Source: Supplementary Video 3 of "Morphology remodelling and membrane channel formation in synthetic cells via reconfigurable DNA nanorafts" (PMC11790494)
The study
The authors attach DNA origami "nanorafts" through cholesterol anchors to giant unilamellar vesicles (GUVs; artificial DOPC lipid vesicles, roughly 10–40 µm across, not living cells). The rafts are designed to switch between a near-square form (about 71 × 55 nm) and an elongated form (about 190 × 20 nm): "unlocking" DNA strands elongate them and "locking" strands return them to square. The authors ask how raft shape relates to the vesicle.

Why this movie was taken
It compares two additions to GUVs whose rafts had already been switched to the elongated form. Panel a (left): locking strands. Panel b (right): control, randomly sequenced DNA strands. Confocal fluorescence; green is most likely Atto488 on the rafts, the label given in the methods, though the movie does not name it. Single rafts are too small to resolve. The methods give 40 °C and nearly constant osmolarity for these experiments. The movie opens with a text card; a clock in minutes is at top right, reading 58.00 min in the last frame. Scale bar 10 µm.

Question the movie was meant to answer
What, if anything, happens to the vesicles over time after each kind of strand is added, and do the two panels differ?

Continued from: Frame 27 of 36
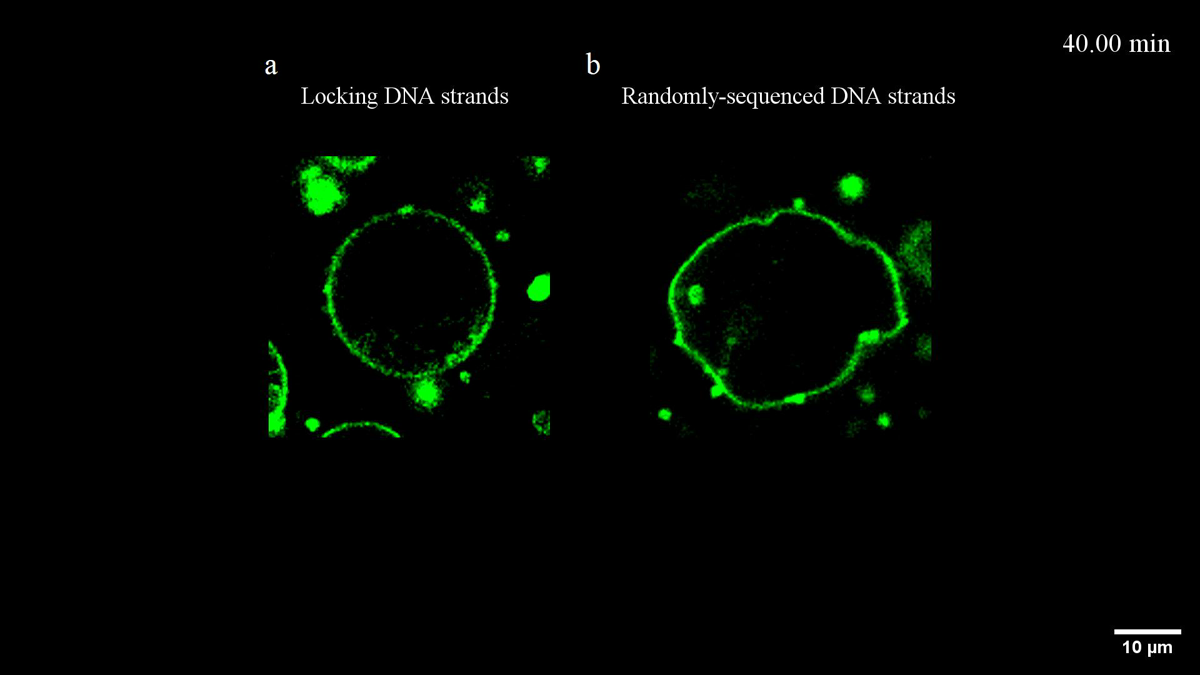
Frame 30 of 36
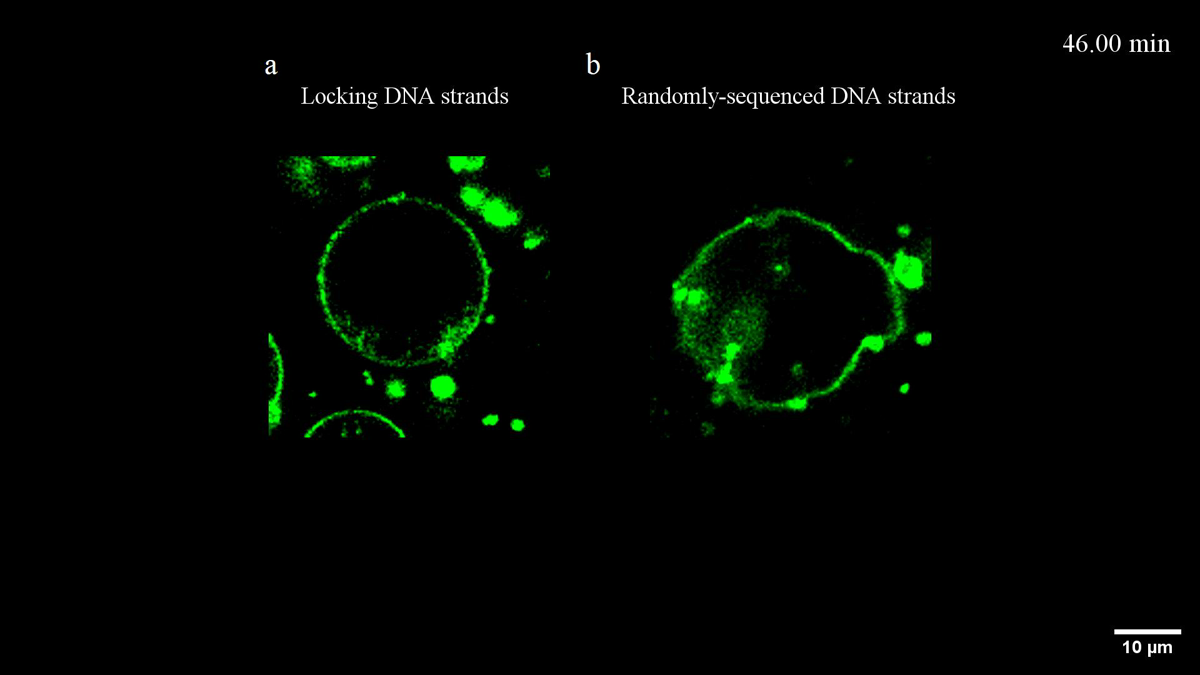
The vesicle given locking strands holds a stable round state: its section stays circular and about 25 µm across for the whole interval, even though the vesicle moves about 2 µm and its neighbours change between 44 and 46 min. Bending elasticity and tension now seem to set its overall shape. The raft-rich folds low on both flanks persist, and one forms a thick patch against the rim by 46 min, either regathered or newly brought into the section by that shift. Recovery is probably global but incomplete, with spare membrane and some clustered or unclosed rafts still held in these folds.

The control vesicle remains lobed and notched. From 42 min raft signal spreads as a haze inside the flank away from the neighbour while its rim blurs and bright clusters line it, and the step at its top softens. The haze is probably membrane lying nearly flat in the plane, as where an inward dent or a sloping flank is cut; the neighbour has faded to a blur too, so sinking of the plane is the likeliest reason these features grow. The body does not round, so random DNA still gives no comparable recovery.

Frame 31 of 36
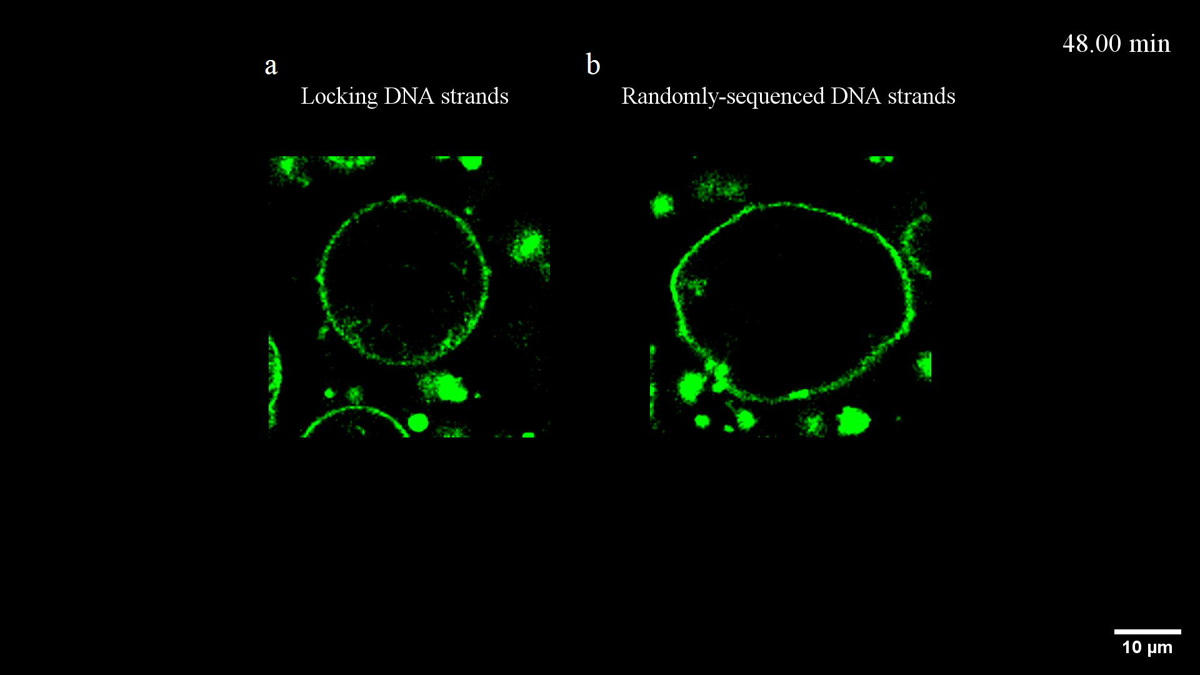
The control vesicle's section loses its notch, dips and inner haze within two minutes, leaving a crisp, convex outline that is still elongated and blunt-cornered, about 36 × 30 µm. A neighbouring vesicle's rim appears and the surrounding bodies change in the same step, much as at 24 min, so a shift in depth or a turn of the vesicle is more likely than sudden release of the membrane, although real unfolding cannot be excluded. The bright raft clusters low on the far flank and base stay in place across the step, so these are probably folded membrane or aggregate bound there. The notch and lobes of the previous minutes were probably confined to part of the vesicle. The sturdier contrast is that its section remains out of round.

The vesicle given locking strands stays circular at about 25 µm, as expected if bending elasticity and tension set its shape after many rafts have closed. The thick raft-rich patch low on one flank spreads into a looser, granular band. Such patches have loosened and gathered before, so this is not yet evidence that the remaining spare membrane has been absorbed.

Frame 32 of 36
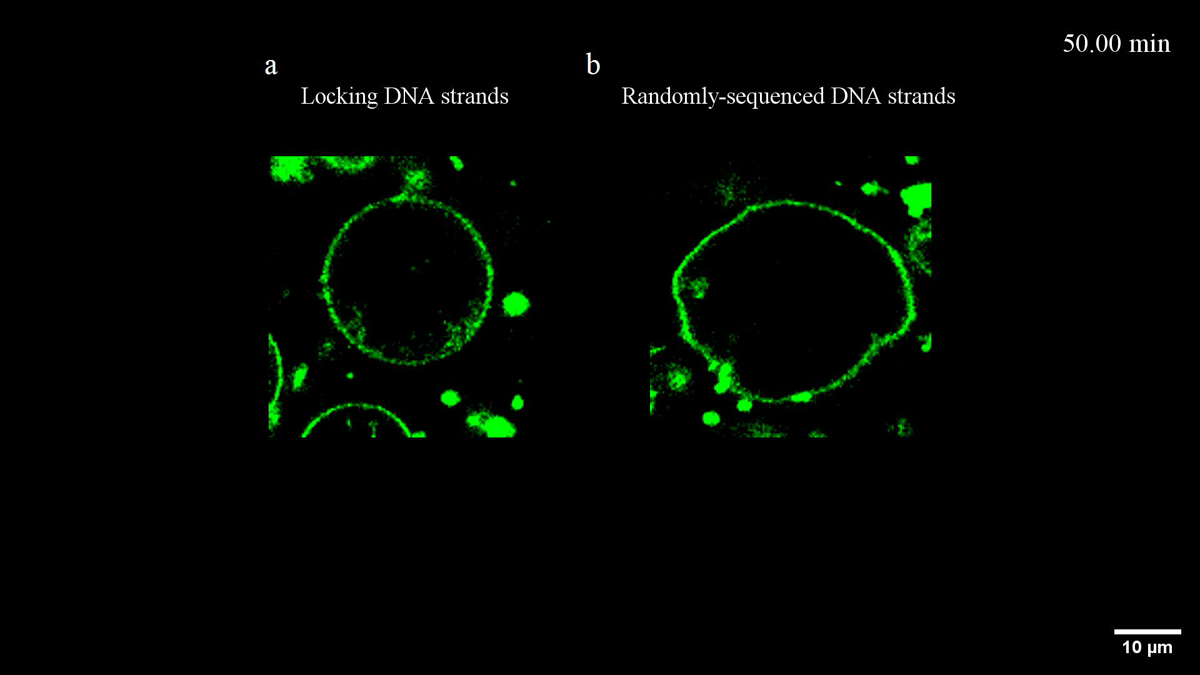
The control vesicle shows its dent again within two minutes: the lower flank on the side facing the neighbour changes from a convex arc into a shallow concavity with a step beside the corner, and its upper shoulders straighten and dip slightly. The body stays about 36 × 30 µm. This is the third time a concavity has appeared at this spot, after 14–22 and 32–46 min, which suggests a standing dent in the membrane that the section enters and leaves, rather than membrane that releases and refolds. A dent that keeps its place is what elongated rafts could hold against bending elasticity, although the rafts' state is unseen. The neighbour's rim blurs again in the same step. The convex outline at 48 min was therefore probably not release, and random DNA has not rounded this vesicle.

The vesicle given locking strands remains circular at about 25 µm, so its global rounding holds. Its raft signal low on one flank bunches inward again from the looser band, with a smaller granular patch on the opposite flank. Spare membrane therefore probably remains stored there, perhaps with rafts that have not closed.

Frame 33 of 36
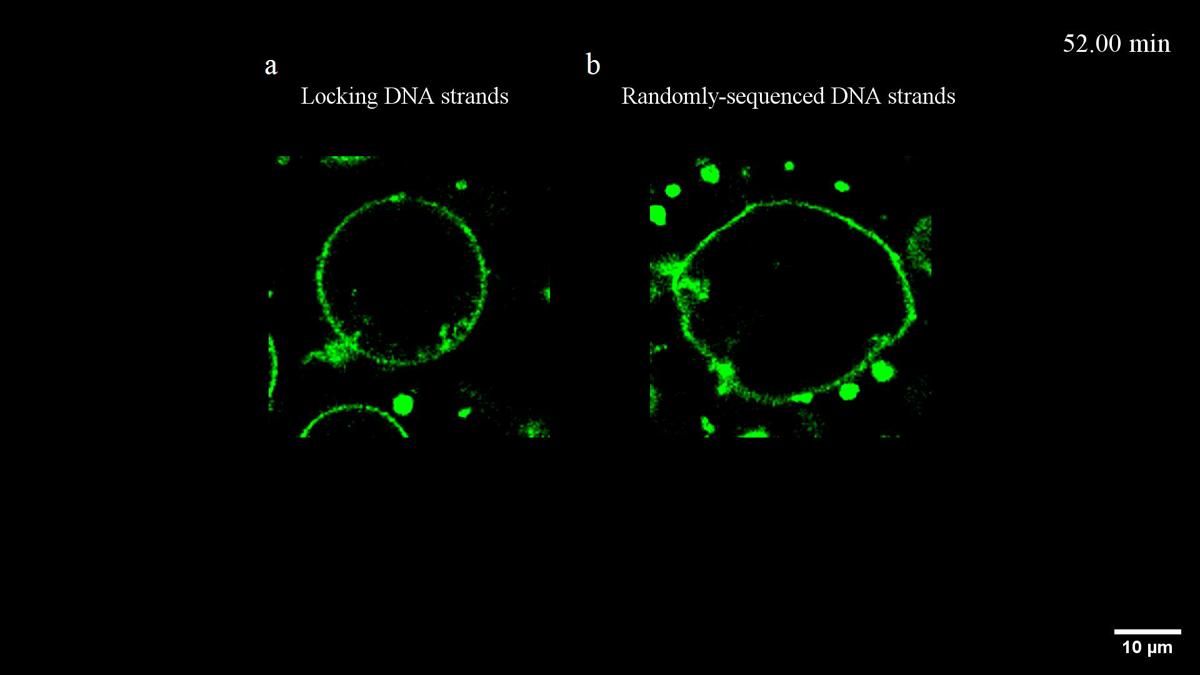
The vesicle given locking strands keeps its round shape, still about 25 µm across, so bending elasticity and tension continue to set its overall form. Spare membrane has not been absorbed: the raft-rich fold on one lower flank bunches into a compact, loop-like clump, while a larger clump with a short tail now sits outside the opposite flank, touching the rim where an inward patch lay at 50 min. Stored membrane may have been pushed outward there, but a drifting raft-lipid aggregate that docked is at least as likely, since loose bodies around the vesicle changed and one that touched its top is gone.

The control vesicle remains elongated, its lower flank still bent inward beside the corner and its shoulders straight. The concavity thus lasts at least two minutes, consistent with rafts that random DNA has left elongated. Raft signal also gathers on both sides of its far corner, probably folded membrane or attached aggregate.

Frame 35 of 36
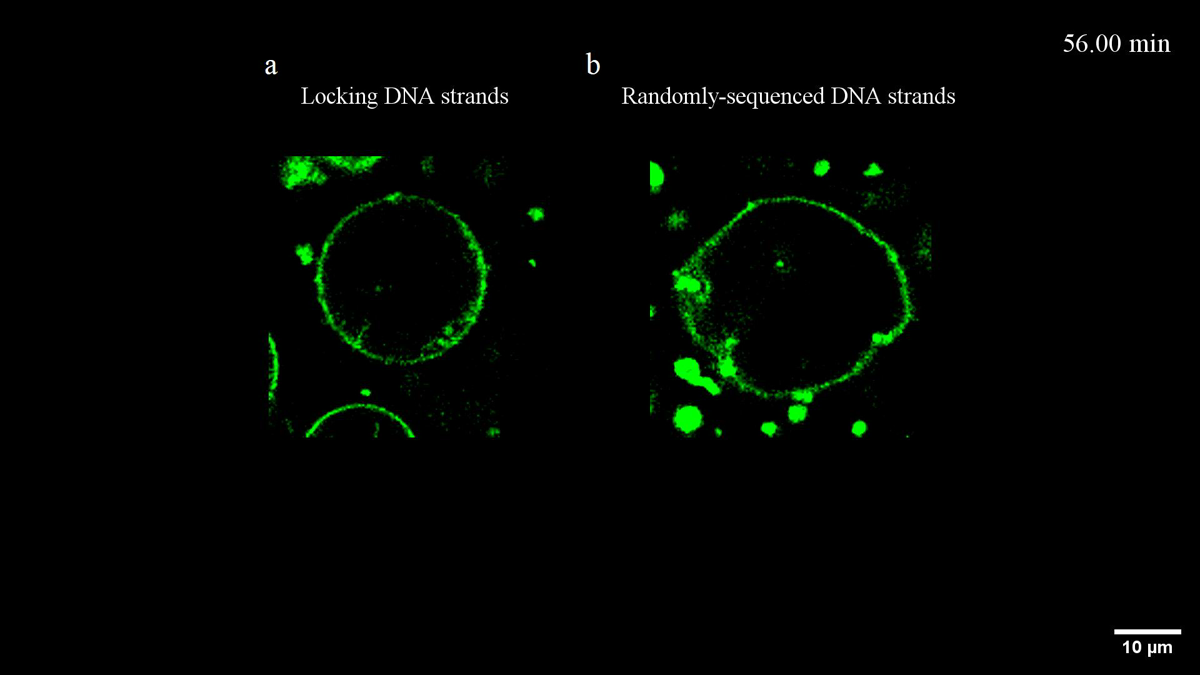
The vesicle given locking strands keeps its round shape, still about 25 µm across, while its remaining folds loosen: the loop-like clump at 52 min spreads into a granular patch against the rim, and a small inward spike with specks persists on the opposite flank. The large outside clump shrinks to a spot by 54 min and is gone by 56 min, so it was more likely a drifting raft-lipid aggregate that docked briefly than membrane pushed out of the vesicle. Some spare membrane probably remains in these patches, which have loosened and gathered before.

The control vesicle stays out of round, about 34 × 30 µm in this section, and its concavity beside the corner sharpens into a step with a bright raft cluster at its inner edge. Clusters persist along the far flank, where haze inside the rim grows by 56 min. The same sequence of notch, cluster and far-flank haze appeared between 38 and 46 min, and the neighbour is again indistinct, so the plane is probably drifting back into a dented part of the vesicle. That the dent looks so similar again suggests that its shape is held there, plausibly by crowded rafts still elongated. Random DNA still has not rounded it.

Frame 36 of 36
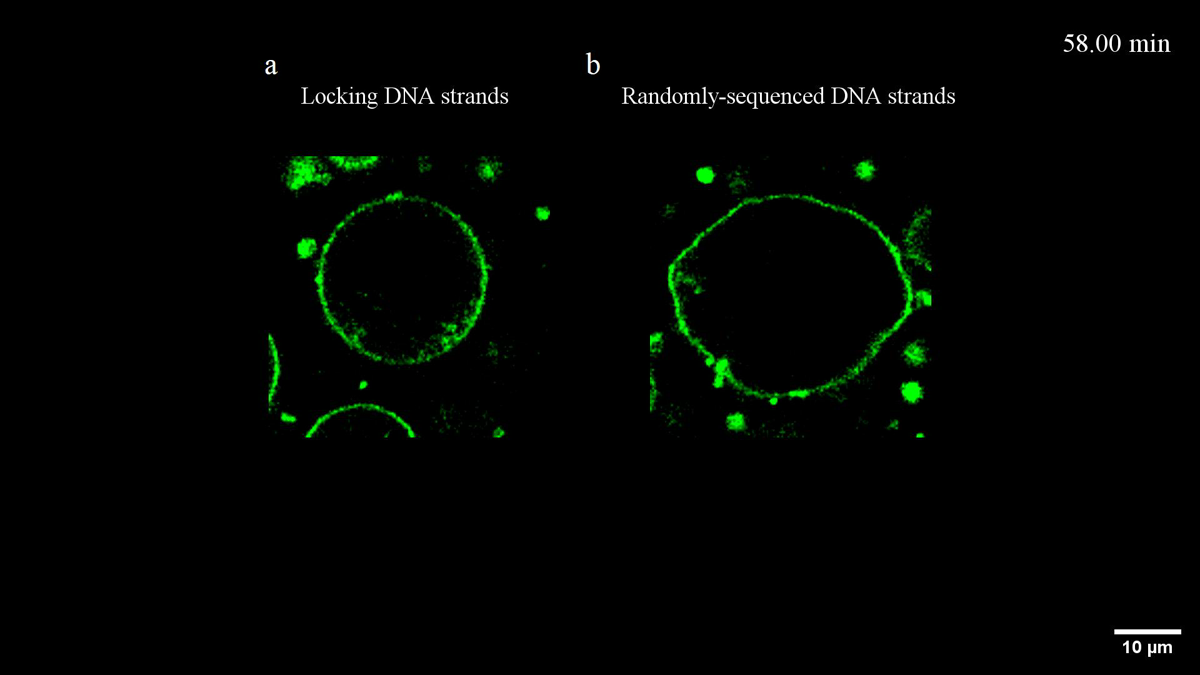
The control vesicle ends the hour still out of round, about 36 × 30 µm, with pointed ends joined by straighter stretches of membrane. Within two minutes its step beside the corner gives way to a nearly straight flank, the bright cluster there disappears, and most of the haze inside the far flank clears, leaving a crisp rim and a small inner patch. The outline has reset in this way before, at 24 and 48 min, each time with a change in the surrounding bodies as now, so a depth shift or rotation out of the dented region is more likely than membrane letting go. The elongated, angular body is common to every such view.

The vesicle given locking strands stays circular at about 25 µm, with granular raft patches still low on both flanks. Its rounding has lasted about 20 min, consistent with closed rafts letting elasticity and tension set the overall shape, while some spare membrane probably remains stored. The panels differ clearly, but one vesicle each, different starting shapes and unseen raft states limit the causal claim.

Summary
Each synthetic cell is a fluid DOPC bilayer carrying cholesterol-anchored DNA rafts, already elongated. Crowded rods may hold the membrane in bends, while bending elasticity and tension favour a smooth outline; locking strands should shift the balance by closing rafts.

The vesicle given locking strands began scalloped and folded, about 1.2 times longer than wide, and changed little for 4 min. Its outline was abruptly smoother at 6 min, in a step where the vesicle moved and its neighbours changed, so a new depth may explain part of it. It refolded from 12 to 20 min, low on both flanks. Its body then rounded gradually from about 24 to 38 min, and from 40 to 58 min stayed circular to within 1–3% at about 25 µm. Raft-rich patches remained, so recovery was global but incomplete.

The control vesicle began less deformed and became more elongated in section, from about 30 × 28 µm at the start to 36 × 30 µm at the end. A dent beside one corner came and went in the same place, deepening as the neighbour blurred and vanishing when the field jumped (24, 48 and 58 min). It is probably a standing dent entered by a drifting plane. The vesicle never became round.

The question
Partly. The panels clearly end differently: the vesicle given locking strands changes from folded at 0–4 min (frames 7–9) to lastingly circular (frames 27–36), while the control stays angular and elongated at every depth sampled (compare frames 12, 19, 31 and 36). The circular state survives two shifts of the field, at 40 and 46 min, and most of the rounding before it was gradual. Heat, time and added DNA alone did not round the control, which supports sequence-specific recovery through raft closure. In a companion movie, a vesicle with square rafts is round until unlocking strands crumple it at about 22 min, while random strands leave another round; the last seven control images there repeat those of 2–14 min, so that control covers only 44 min.

The cause is not proved. The movie shows one vesicle per condition, with different starting shapes, no view of raft state and single drifting sections. The study's reconstruction of a vesicle bearing elongated rafts is dented all over, so an outline can change with depth alone. The early smoothing did not last and local folds persist, so "shape recovery" describes the overall outline, not all the membrane. The control's changing notches should not be read as progressive deformation.

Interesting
First, the vesicle given locking strands loses section diameter as it rounds, from about 29 µm at 10 min to 25 µm at 40 min. About 1 µm goes in the single step at 40 min, when the field jumps, but most goes gradually before it. It may have lost volume through leakage or membrane through shedding, or been cut off its equator. Confidence is low. Z-stacks with a lumen dye and a lipid dye would separate these.

Second, its raft-rich folds keep returning low on both flanks, even after global rounding (frames 26, 31 and 36). They may be membrane reservoirs held by clustered or unclosed rafts. I am fairly sure they persist, but unsure why. A lipid dye plus a FRET reporter of raft shape would show whether rafts there stay open; mild osmotic swelling would test whether the folds are usable membrane.

Third, a raft-labelled body sits inside the control's far flank. It is visible at 22 min (frame 18), resolves into a ring from 34 to 38 min (frames 24–26), and leaves a patch at 48 and 58 min, being lost from view at 24 min when the plane shifts. It may be an invaginated pocket or internalised vesicle. Confidence is moderate to low. An outside-only quencher or DNase would test whether it is sealed.

